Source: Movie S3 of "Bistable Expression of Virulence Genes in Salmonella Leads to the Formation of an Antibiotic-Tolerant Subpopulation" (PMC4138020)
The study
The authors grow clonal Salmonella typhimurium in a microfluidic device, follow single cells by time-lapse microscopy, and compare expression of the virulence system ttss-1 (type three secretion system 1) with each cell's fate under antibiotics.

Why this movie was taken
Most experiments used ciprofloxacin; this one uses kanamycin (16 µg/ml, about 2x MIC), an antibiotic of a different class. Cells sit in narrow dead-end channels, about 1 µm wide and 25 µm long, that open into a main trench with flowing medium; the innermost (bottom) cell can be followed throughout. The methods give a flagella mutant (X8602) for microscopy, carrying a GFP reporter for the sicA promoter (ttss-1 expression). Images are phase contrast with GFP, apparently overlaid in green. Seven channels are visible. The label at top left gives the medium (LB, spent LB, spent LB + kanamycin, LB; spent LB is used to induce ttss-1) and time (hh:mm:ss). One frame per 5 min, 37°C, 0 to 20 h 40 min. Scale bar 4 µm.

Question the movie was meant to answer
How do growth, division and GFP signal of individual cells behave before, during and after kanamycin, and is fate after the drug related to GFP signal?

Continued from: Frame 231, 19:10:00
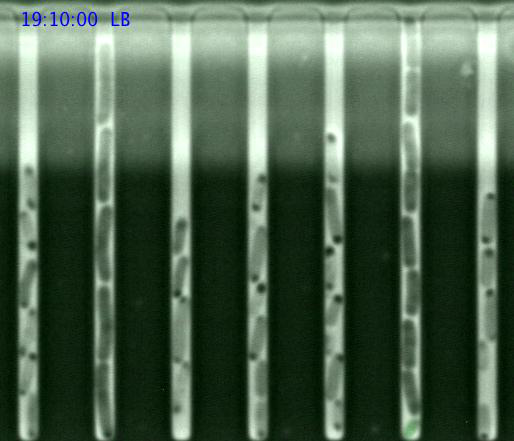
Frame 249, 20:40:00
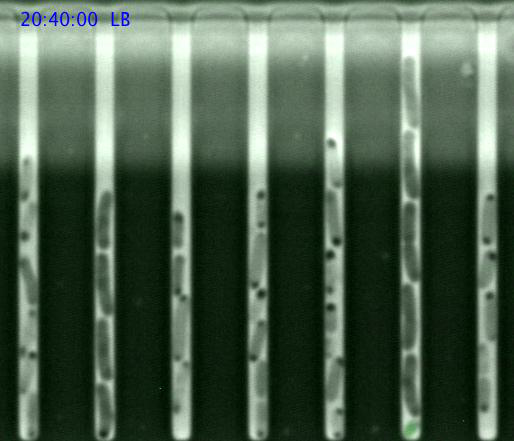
The survivors descended from ttss-1-expressing cells keep cycling to the end, shedding offspring that could seed a new population. In the mixed channel, innermost cells divide repeatedly and push relatives outward, with one cell again reaching about 12 µm before division. By 20:40 four cells of about 5 µm remain; the sudden loss of outer cells between 20:30 and 20:35 is departure into the trench, since those left are smooth and newly divided. A dark spot stays at the innermost cell's closed-end pole, perhaps an old aggregate retained at the old pole, as aggregates are in *E. coli* after proteotoxic stress (PMC6112618). In the other surviving channel, rods lengthen and divide, GFP-negative throughout, while their short bright relative remains inert.

The drug-arrested GFP-negative cells never regrow in over eleven hours. One innermost cell drifts outward without lengthening, consistent with passive movement.

Regrowth is confined to the two lineages expressing ttss-1 at exposure; the reverted, once-isolated group left no growing cells, so current state probably mattered more than ancestry. Two clonal lineages cannot separate slow growth from ttss-1 itself as the protective cause.

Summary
Clonal *Salmonella* cells switch ttss-1 on or off, pass the state to daughters and can revert. GFP from the sicA promoter reports expression but outlasts it until growth dilutes it; one non-growing cell keeps its signal for over ten hours, so bleaching does not explain the fading elsewhere. In LB (00:00–03:00), GFP-negative cells double in about 23–30 min. Expressers grow more slowly and, around 01:50, divide into very short cells. One lineage turns on in LB by 00:50. Spent LB halts GFP-negative growth within 5–10 min of 03:00, while expressers brighten. Growth resumes from about 04:00, one negative lineage activates from about 05:15, and the once-isolated expressing lineage fades to the negative level by 05:50.

Kanamycin (from 05:55) does not act at once: GFP-negative cells keep dividing until about 06:25, then acquire polar spots and mostly stop by 07:40. Expressers slow down too, to doublings of several hours, but keep growing to 09:00. After the return to LB, growing cells appear only in the two lineages that were expressing at exposure. They speed up gradually, approach the drug-free rate around 14:00–16:00, dilute their GFP and cycle to 20:40. Negative cells never regrow and many turn pale, so most have probably died.

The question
The movie answers partly: the association is clear, its cause is not. Before the drug, GFP-positive cells usually grow more slowly (01:50), although this gap narrows and briefly reverses in spent LB. During kanamycin, negative cells arrest while positive cells continue slowly (09:00), and reverted relatives in the same channel arrest as well, so local drug supply is not the explanation. Afterwards, only two of seven channels contain growing cells, both descended from expressers (20:40), so fate does relate to GFP signal at exposure. The match is not perfect: one short bright cell stays inert and at least one cell in the mixed channel probably died. Two clonal lineages are a small sample, cells lost to the trench have unknown fates, and slow growth cannot be separated from ttss-1 itself.

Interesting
1. Expressers divide faster than they gain mass, producing nearly round cells about 1.5 µm long (01:50), then partly recover length by 02:55. Division timing may lag behind a sudden drop in growth. The observation is firm, the mechanism a guess. A chromosome and FtsZ reporter, compared with growth-matched non-expressers, would test it.

2. The once-isolated lineage, GFP-positive for hours, loses its signal before kanamycin and leaves no growing cells (20:40). Protection may fade within a few generations of reversion. Confidence is moderate, from one lineage. Adding drug at set times after switch-off, with a short-lived reporter, would test it; inducing ttss-1 without slowing growth would separate the two causes.

3. Arrested cells carry persistent polar spots, and one survivor keeps a spot at its closed-end pole while growing. These may be protein aggregates: streptomycin causes phase-visible inclusions in *E. coli*, and aggregates at a pole are inherited asymmetrically (PMC6112618). Similar dense spots appear in some cells after high-dose ciprofloxacin in a companion movie, so they may not be specific to mistranslation. Their presence is clear, their identity uncertain. A labelled IbpA chaperone with a membrane-integrity dye would test both aggregation and death.

